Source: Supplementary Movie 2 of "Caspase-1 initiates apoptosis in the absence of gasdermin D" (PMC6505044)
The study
The authors switch on caspase-1, a protease normally activated in inflammasomes, in cells with or without gasdermin D (GSDMD), a protein that forms pores in the cell membrane once caspase-1 cuts it. They compare what happens to the cells.

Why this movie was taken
It shows the GSDMD-lacking condition; companion movies show wild-type cells and cells lacking both GSDMD and GSDME. The cells are Colon-26 mouse colorectal carcinoma cells carrying a caspase-1 fused to drug-binding domains (CL26-iCasp1), with Gsdmd knocked out. They are treated with 50 nM AP20187, which brings the fused caspase-1 molecules together and activates them. Single panel: transmitted light in grey, with Yo-Pro-1 fluorescence in green. Yo-Pro-1 is a dye that intact cell membranes keep out. Time-lapse on a fluorescence microscope at 37 °C; the printed clock runs from 0:00 to 3:00, apparently hours:minutes (the unit is not stated). Scale bar 50 µm.

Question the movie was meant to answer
When caspase-1 is activated in cells without GSDMD, do cell shape and membrane integrity change, and if so how and when?

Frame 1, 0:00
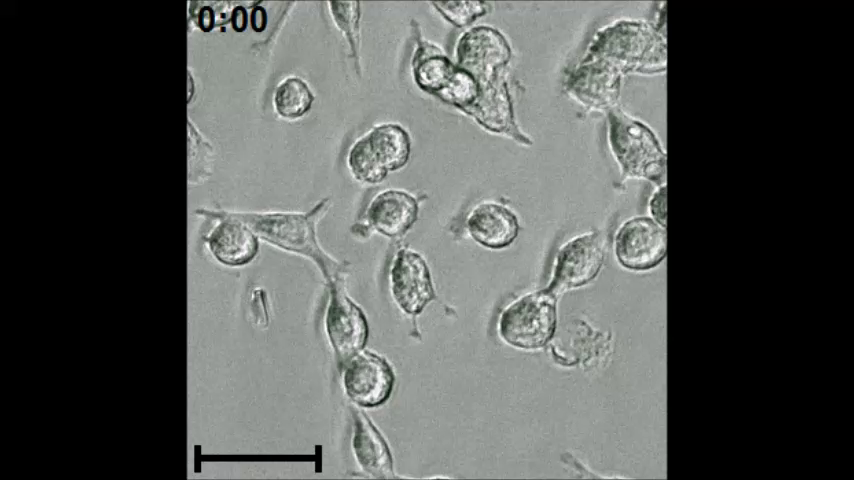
These Colon-26 carcinoma cells carry a caspase-1 that can be switched on without an inflammasome: AP20187 pulls the drug-binding domains together, and the paired proteases activate each other. In cells with GSDMD, active caspase-1 frees its pore-forming N-terminal fragment, which perforates the plasma membrane, so that ions and water flow in and the cell swells and lyses (pyroptosis). With Gsdmd knocked out, that direct route is missing. The test is whether the protease can still kill through its other substrates. Other work suggests it can engage Bid and the apoptotic caspases, and that caspase-3 can cleave GSDME to open a later pore. Cell shape reports the kind of death, while Yo-Pro-1, which fluoresces on binding nucleic acids, reports when the membrane becomes permeable.

At 0:00 the cells' membranes are still a barrier: no nucleus shows clear Yo-Pro-1 signal. Many cells are spread into spindles or polygons anchored by thin processes, so their adhesions and cytoskeleton are working. Others are round but smooth-edged, some in pairs, probably loosely attached or recently divided; roundness alone is therefore not a sign of death here. I see no widespread blebbing or ballooning. The pale, ragged patch beside one pair may be a thinly spread cell or a remnant of an earlier death.

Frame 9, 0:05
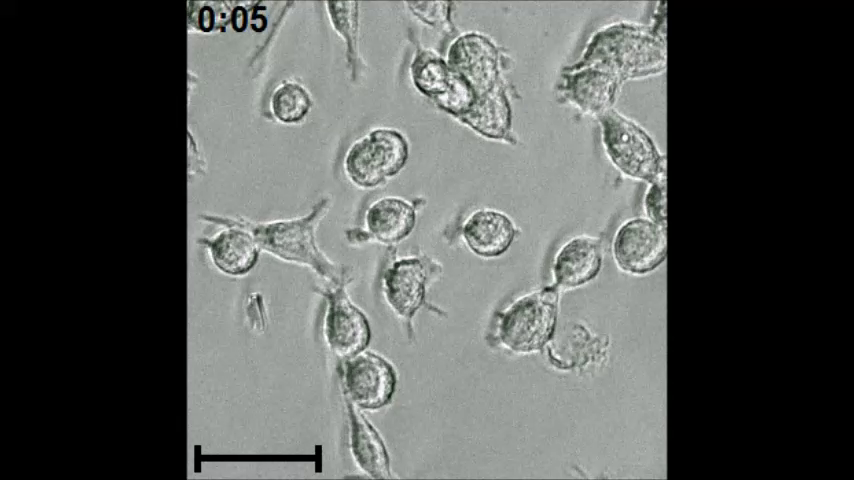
The membranes still exclude Yo-Pro-1 and no cell balloons, so five minutes on the clock has brought no visible lysis. The cells remain mechanically active. The upper cell of the pair beside the ragged patch draws in from an elongated shape to a near sphere, keeping a narrow link to its partner, and the nearby cell with thin processes shortens into a compact body with a blunt, uneven edge. The triangular cluster also pulls in its pointed tail. Such retraction probably reflects actomyosin contraction with loosened adhesion.

Other cells push outward: the partner in that pair puts out a small fringe, and the cluster near the chain of cells extends ragged edge projections, probably ruffles, which require an intact cortex and energy supply. Because protrusion and retraction occur together, ordinary motility explains this as well as early caspase-1 signalling does. Only sustained rounding across many cells would favour a response to the protease.

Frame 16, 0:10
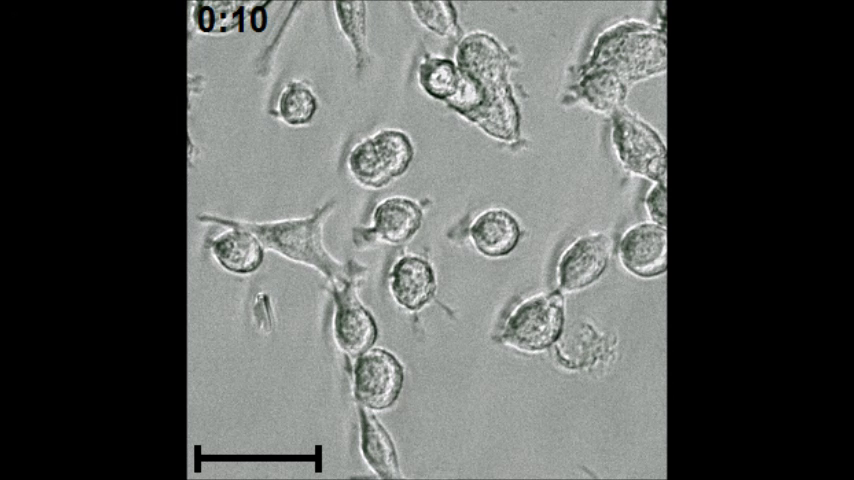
The cells still behave as living, motile cells. Their membranes exclude Yo-Pro-1 and none balloons, so ten minutes on the clock has produced neither visible lysis nor a shared change of shape.

The upper cell of the pair beside the ragged patch, which had drawn into a near sphere, lengthens again into an oval. Its rounding was therefore reversible, which fits ordinary cycles of contraction and respreading better than commitment to death. Its partner withdraws the fringe and becomes more angular, while the triangular cluster puts out a small ruffle at its tip. Such remodelling needs ATP and working actin.

The compact cell with the uneven edge does keep rounding: its outline smooths into an oval, leaving thin strands that are probably retraction fibres still fixed to the substrate. This could be early detachment downstream of caspase-1, routine motility or entry into mitosis; one cell cannot distinguish these.

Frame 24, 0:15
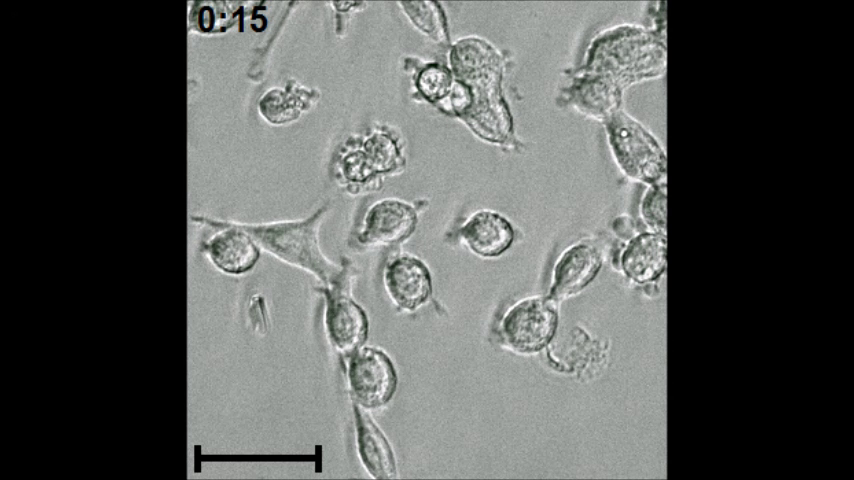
Caspase-1 activation now appears to be triggering an apoptosis-like response without GSDMD. Within five minutes, three previously smooth round cells or pairs start blebbing: the two-lobed pair shrinks into two dense bodies fringed with small blebs, the small isolated cell collapses with blebs clustered on one side, and the round cell at the field's edge beside the upper chain puts out several larger ones. The spindle cell at the top edge also retracts to a lumpy remnant on a short stalk.

Blebs form where contractile pressure pushes membrane off a weakened cortex. In apoptosis, caspase-3 drives this by cleaving and activating ROCK1; here caspase-1 probably reaches caspase-3 through Bid and mitochondria, though the frames do not show the pathway. Yo-Pro-1 remains excluded, and the cells shrink rather than balloon, so blebbing precedes detectable dye entry. Mitotic blebbing would not explain this several-cell onset. The triangular cluster and most other cells do not yet bleb, so cells cross the threshold at different times.

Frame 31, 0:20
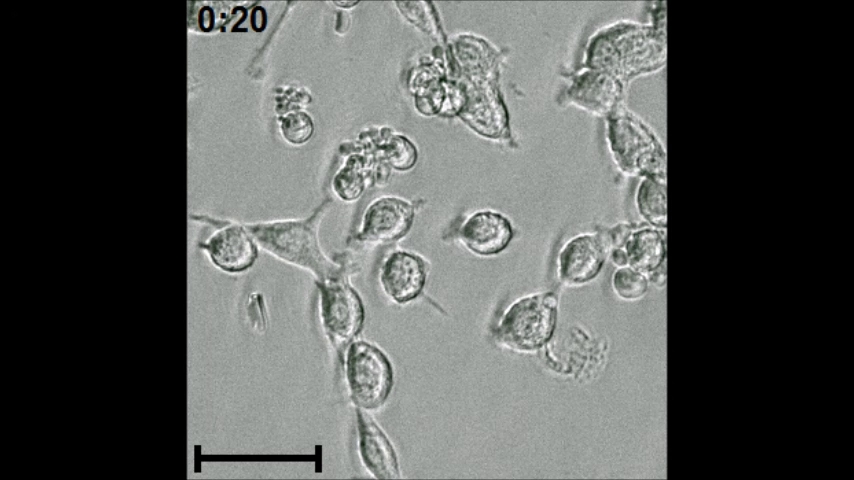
The cells that began blebbing are now sorting into lobes while their membranes still exclude Yo-Pro-1. The small isolated cell consists of one smooth sphere with a grape-like cluster of small bodies beside it. The two-lobed pair likewise forms two smooth bodies, with the blebs gathered mostly between them and along one side. Sustained actomyosin contraction, probably driven by caspase-cleaved ROCK1, could push contents into lobes like this. No piece has visibly drifted away, so all may still be connected, and this is not yet evidence of break-up into apoptotic bodies.

The response is also spreading: the round cells against the triangular cluster, smooth at 0:15, turn into a knot of lobes, while their flattened neighbours keep their shape. At the field's edge the blebbing cell now carries a much larger smooth bleb. Its cortex has probably failed to pull the membrane back; local swelling is possible, but without dye entry it is not evidence of lysis. The cells of the pair beside the ragged patch only change shape, as they did before.

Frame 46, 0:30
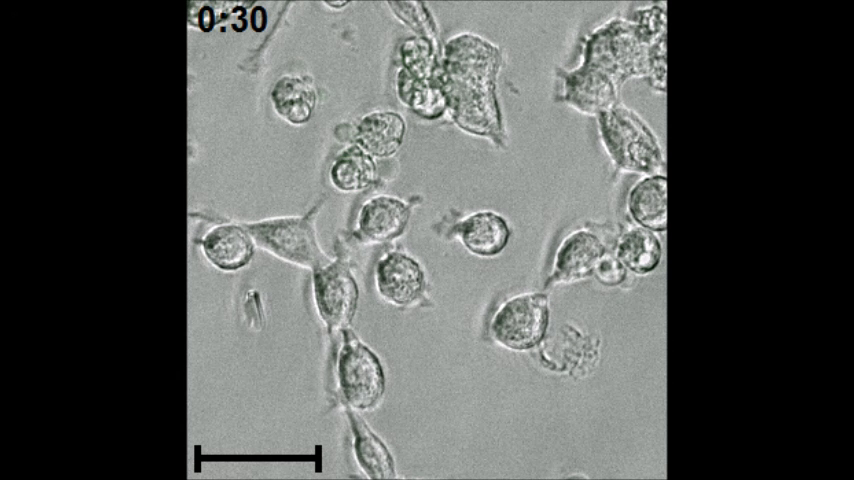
The first responders are leaving vigorous blebbing and becoming rounder, and some may be starting to swell. The small isolated cell draws its sphere and grape-like cluster back into one lumpy body, so those lobes were still connected. In the two-lobed pair, the fine blebs largely disappear, both bodies enlarge, and pale, smooth blebs appear beside them. Their low contrast suggests dilute contents, as if water is entering and the weakened cortex no longer pulls membrane back; merging of blebs could also explain the larger bodies. No nucleus shows clear Yo-Pro-1 signal, so any early ion or water imbalance precedes detectable dye entry.

The response also recruits new cells: those at the field's edge in the upper chain, smooth at 0:25, are knobbly by 0:30. Meanwhile, the cell with the thin tail spreads a ragged fringe and withdraws it, still motile, which again shows how uneven the timing is.

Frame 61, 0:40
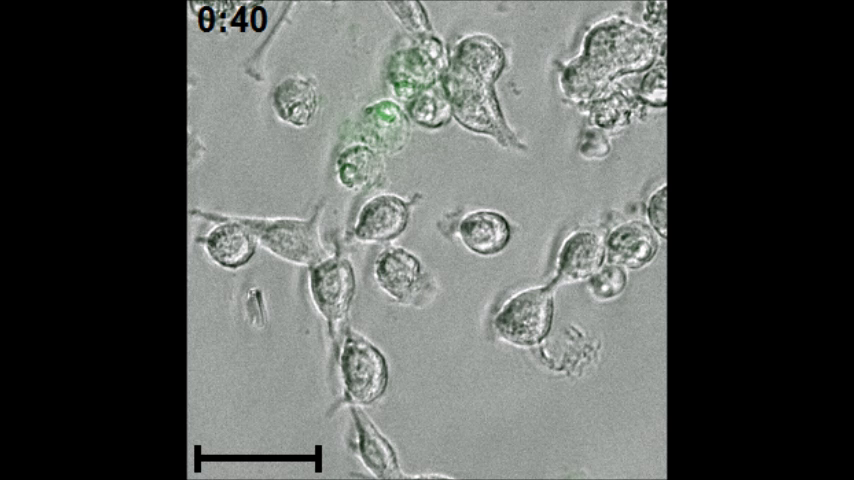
The earliest responders now lose their membrane barrier, so activated caspase-1 can lead to permeabilisation without GSDMD. In the two-lobed pair, Yo-Pro-1 signal is faint at 0:35 and clear by 0:40, roughly 25 minutes after blebbing began. The upper body also becomes pale and low in contrast, as if its cytoplasm were diluting or leaking, with the dye concentrated at one spot, probably condensed chromatin. Part of the knot against the triangular cluster rounds into a larger body and takes up dye too.

Apoptosis-like contraction followed by lysis fits secondary necrosis, with caspase-3-cleaved GSDME a plausible pore. Yo-Pro-1 can also enter apoptotic cells through pannexin-1 channels, but the loss of contrast favours broader membrane failure. Blebbing does not lead to dye entry on a fixed schedule: the small isolated cell, equally early, shows no clear signal.

Meanwhile the elongated cell below the upper chain, still spread at 0:35, collapses into a blebbing cluster by 0:40 without detectable dye.

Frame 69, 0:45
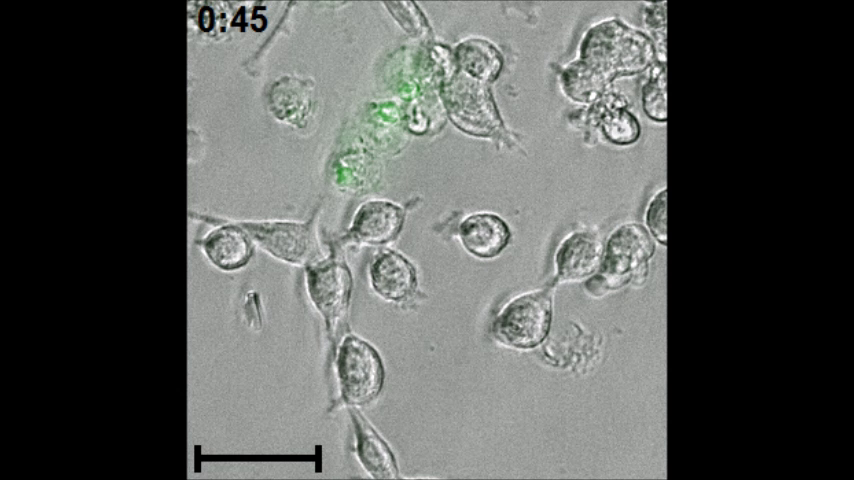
Permeabilised cells are now progressing to what looks like lysis. Both bodies of the two-lobed pair and part of the knot against the triangular cluster lose their firm outlines and fade to pale, granular ghosts, with Yo-Pro-1 concentrated in a few bright spots, probably condensed chromatin. A cell loses contrast this way when its dense cytoplasm leaks out or dilutes, which pannexin-1 channels alone would not explain. GSDME pores are a plausible route, and in other work NINJ1 drives the final membrane rupture, but these frames identify neither.

The small isolated cell, lagging at 0:40, now follows: its edge becomes ragged, its contrast falls and faint dye appears, about 30 minutes after it began blebbing. Blebbing therefore commonly precedes permeabilisation here, with a variable delay.

The delay is longer in another first responder. The field's-edge cell that has blebbed since 0:15, now pressed against the upper cell of the pair near the ragged patch, draws its body and large side bleb together into one lobed mass without clear dye. The triangular cluster's upper part rounds into a distinct sphere, perhaps early detachment. Most spread cells remain unchanged.

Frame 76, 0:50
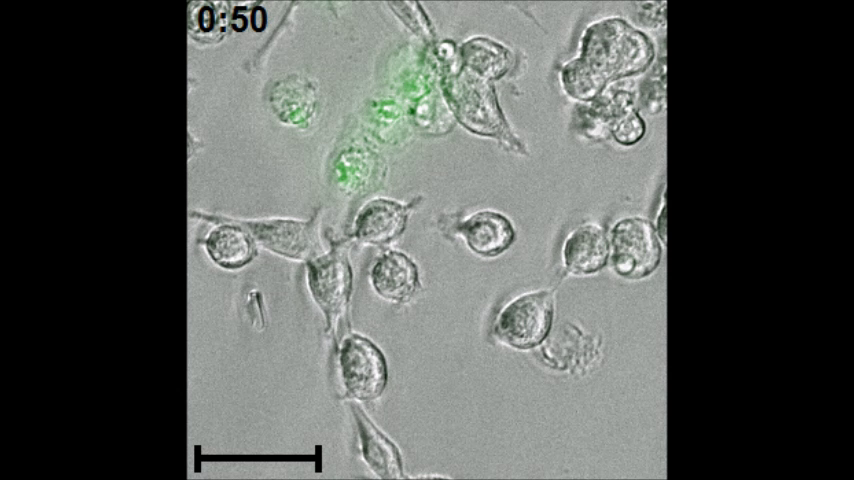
The permeabilisation sequence continues cell by cell. The small isolated cell takes up more Yo-Pro-1, now concentrated at one spot, probably condensed chromatin, while its body stays pale and granular. Its faint signal at 0:45 was therefore real barrier loss. The lower body of the two-lobed pair also brightens as a rounded ghost, with dye still reaching nucleic acid.

The field's-edge cell that began blebbing at 0:15 gathers its lobes into a larger round body with a distinct small sphere on one side, still excluding dye after 35 minutes. The two-lobed pair passed through a similar smooth stage about ten minutes before its clear dye entry. Weakening contraction and early water entry probably contribute, though blebs may simply be reabsorbed.

The cell below the upper chain, which collapsed by 0:40, is still in its contractile phase: one firm sphere beside granular, blebbing material, without clear dye. The triangular cluster's upper part becomes angular again, weakening my detachment reading.

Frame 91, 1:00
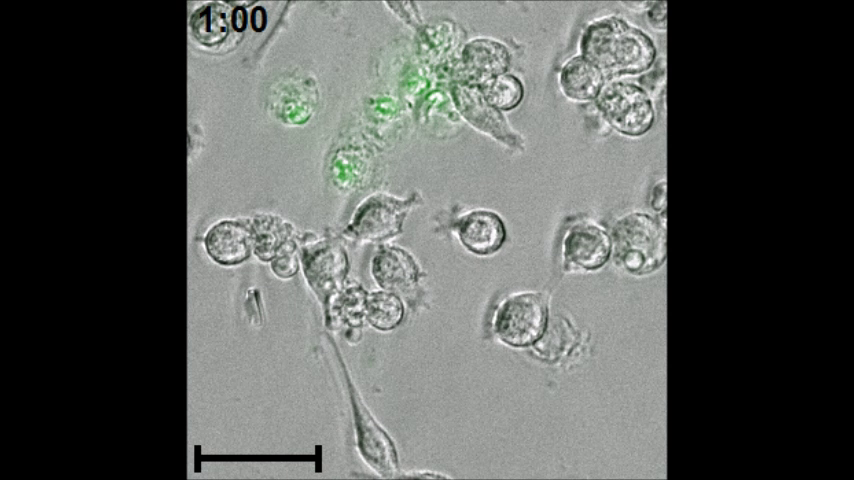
Well-spread cells keep entering the death programme. The elongated cell next to the left-hand round cell loses its long processes and is already a row of blebs by 0:55. The oval cell above the thin-tailed spindle also shrinks into a dense, blebbing body, then separates into a knot of lobes and one smooth sphere. Both exclude Yo-Pro-1, so contraction again precedes detectable permeabilisation.

Earlier responders move on. The cell below the upper chain that collapsed by 0:40 gathers its lobes into a smooth oval with pale inclusions, still without clear dye. The field's-edge cell that blebbed from 0:15 broadens and pales around its small sphere, supporting water entry over simple bleb reabsorption; any pore there may initially favour ions and water. A granular, dye-positive body also emerges atop the knot, extending membrane failure there.

In the triangular cluster, the tailed part turns lumpy by 0:55, and by 1:00 a smooth sphere stands beside a thin, tailed sheet. A cell has probably contracted here, but whether the sheet is its own spread base or a flat neighbour cannot be told.

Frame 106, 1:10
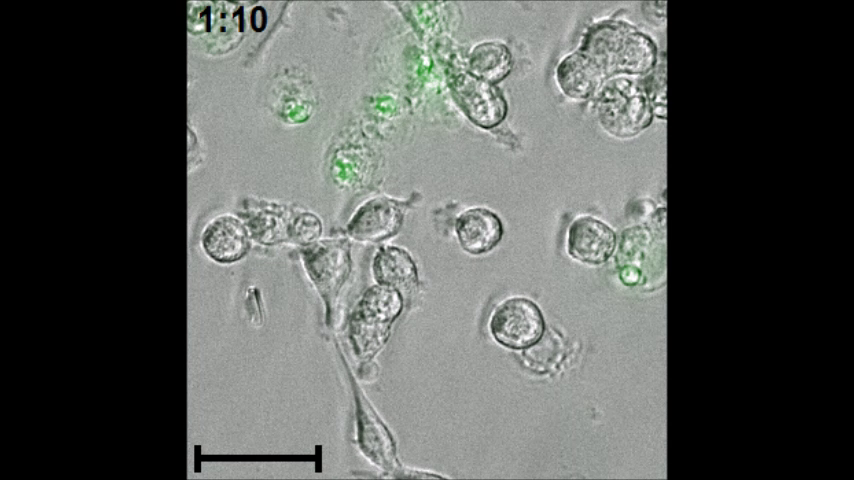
One of the first cells to bleb now completes the contraction-to-permeabilisation sequence, but slowly. The pale field's-edge cell, which began blebbing at 0:15, shows faint Yo-Pro-1 at 1:05 and clear signal at 1:10, a lag of 50 to 55 minutes, against 20 to 30 in the other early responders. The lag therefore varies about twofold even among cells that start together. Its broadening and loss of contrast preceded dye entry, supporting early water entry. Dye marks its small round body as well as a diffuse haze, so this body is probably a fragment containing condensed chromatin. The swollen cell under the clock also gains faint dye.

Others follow at earlier stages, without clear dye. The cell below the upper chain becomes lobed again, then broadens and pales around large clear compartments, probably swelling. The elongated cell beside the left-hand round cell and the oval cell above the thin-tailed spindle exchange fine blebs for larger, smoother bodies, as if contraction is easing. In the triangular cluster, the sphere, with granular lobes attached at 1:05, settles as one large oval body over the tailed sheet, which stays adherent. The thin-tailed spindle stays spread, so susceptibility or timing still differs between cells.

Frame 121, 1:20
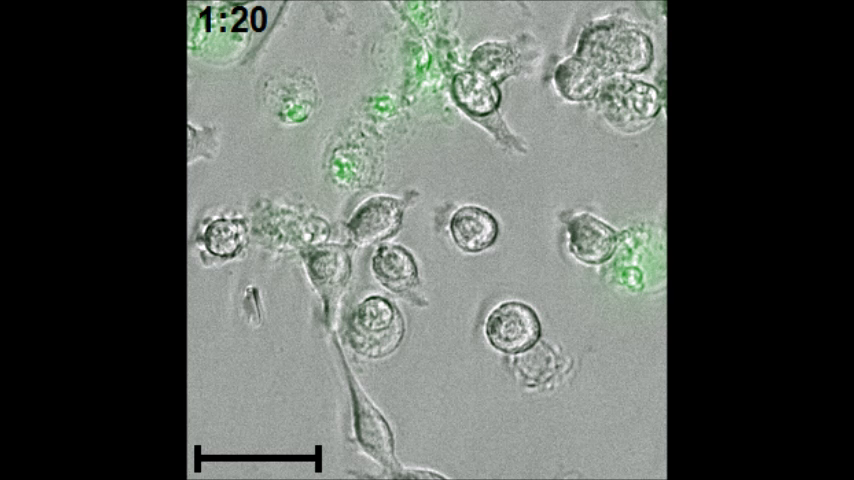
The cell beside the left-hand round cell now begins to lose its membrane barrier, about 25 minutes after blebbing: it breaks into a pale, granular body and takes up faint Yo-Pro-1 by 1:20. Its round neighbour, smooth at 1:15, shrinks and blebs by 1:20, so caspase-1 signalling still recruits cells.

The oval cell above the thin-tailed spindle swells into a pale round body, about 23 µm across, with a denser sphere, perhaps condensed chromatin, over or inside it, without clear dye. Together with the field's-edge cell, this supports water entry before detectable Yo-Pro-1 entry, perhaps through a small pore or failed ion pumping. The field's-edge cell is now a large, pale balloon filled with diffuse dye. Its outline persists, so the envelope has become leaky without vanishing, and nucleic acid has probably spread through it. The swollen cell under the clock brightens in the same way.

In the triangular cluster, the large rounded body keeps a firm outline and excludes dye, while the tailed sheet under it stays attached and the upper cell extends a fringe. Neighbouring cells also send out small processes, showing that they retain working actin.

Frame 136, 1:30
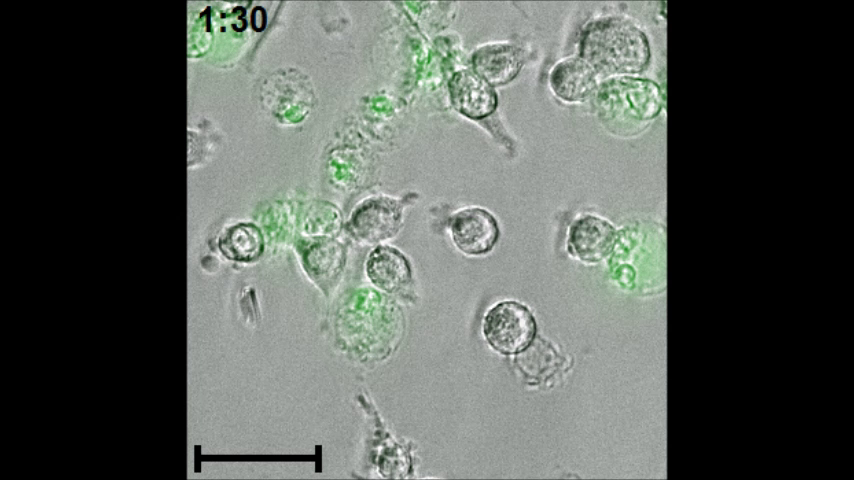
The thin-tailed spindle now enters the death programme: still stretched at 1:25, by 1:30 it has lost its long link to the cell above and contracted into a blebbing body with a beaded stalk. Its survival so far therefore reflected delay, not resistance. Caspases probably crossed a threshold in this cell, driving actomyosin contraction and loosening adhesion; the membrane still excludes Yo-Pro-1.

The oval cell above it completes the sequence, taking up dye by 1:25, about 30 minutes after blebbing, then widening to a granular ghost about 29 µm across. Swelling thus preceded dye entry again, and dye concentrates in its dense sphere, supporting condensed chromatin. The cell below the upper chain, faint at 1:25, stains clearly only now, about 50 minutes after collapsing, another long lag. Differences in the supply of GSDME-type pores or in membrane repair could explain the spread.

The left-hand round cell gathers its blebs to one side, then becomes a smooth sphere with a few small vesicles beside it, without dye. Its contraction has either eased or paused.

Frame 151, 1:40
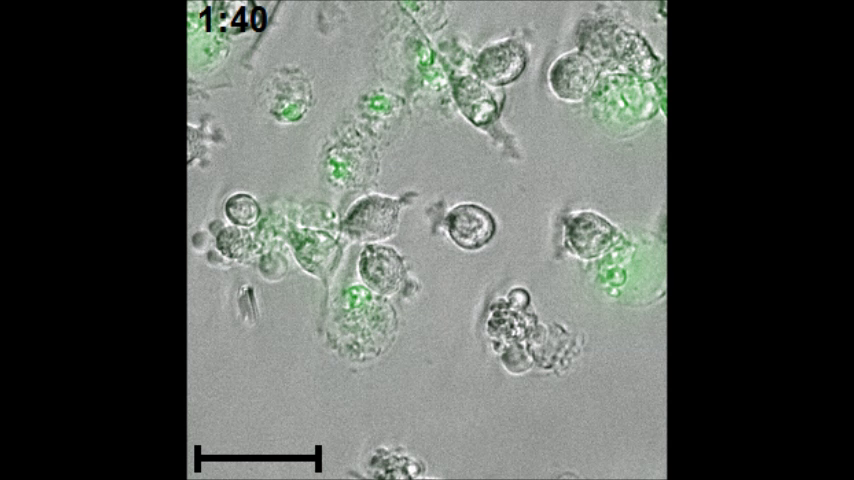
Caspase-1 signalling keeps recruiting cells abruptly: the smooth round cell with the pale, ragged structure attached below it becomes a knot of lobes by 1:35, still excluding Yo-Pro-1 at 1:40. A long delay followed by such rapid collapse fits all-or-none mitochondrial permeabilisation and caspase-3 activation, as known in apoptosis, though neither is shown. The largest cell of the upper chain likewise loses its smooth, rounded outline and becomes lobed without clear dye.

The thin-tailed spindle loses its stalk by 1:35, becoming a compact blebbing cluster as contraction probably overcomes its last adhesion. The left-hand round cell, briefly smooth at 1:30, divides into a smooth sphere, a granular body and paler blebs, so contraction can pause and resume.

Below the upper chain, the already stained cell loses its firm outline and becomes granular, fitting progression from permeabilisation to lysis, perhaps via GSDME. The rounded body over the triangular cluster's tailed sheet gains a bright, refractile compartment without clear dye, perhaps a vacuole, a condensed fragment or an overlying bleb.

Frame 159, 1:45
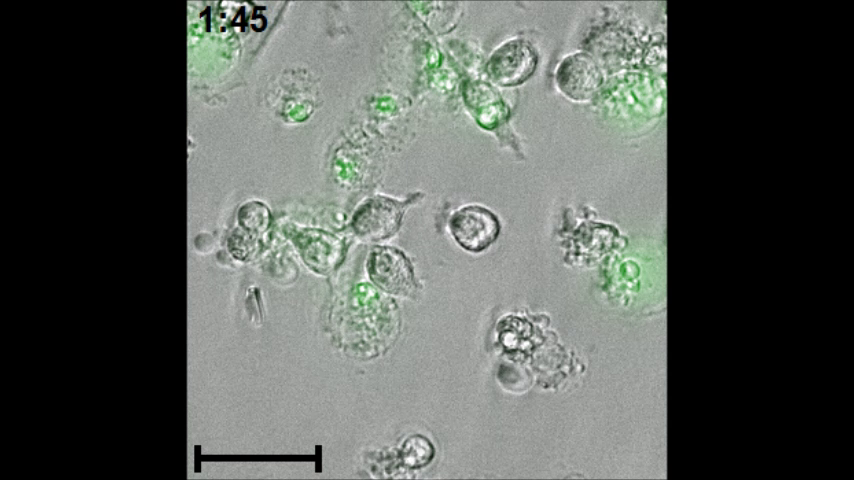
The rounded body over the triangular cluster's tailed sheet now loses its membrane barrier: Yo-Pro-1, absent at 1:40, is clear by 1:45 around the refractile compartment, whose own brightness may mask dye inside it. This body had formed through a lumpy, contracted stage between 0:55 and 1:05, so contraction probably preceded dye entry here too, by about 45 minutes. The tapered sheet beneath keeps its tail; because the two overlap, which cell holds the dye cannot be settled.

The angular cell beside the dye-positive ghost near the ragged patch, smooth at 1:40, is covered in blebs by 1:45 without clear dye of its own, so recruitment continues. The upper chain's largest cell, lobed at 1:40, becomes ragged with many small blebs, still contracting and without clear dye.

Contractile bodies also remodel: the former thin-tailed spindle forms a smooth sphere beside a ragged cluster, while the left-hand cell's sphere and granular body draw together, so they were probably still linked. The smooth cells at the centre remain intact, keeping the population out of step.

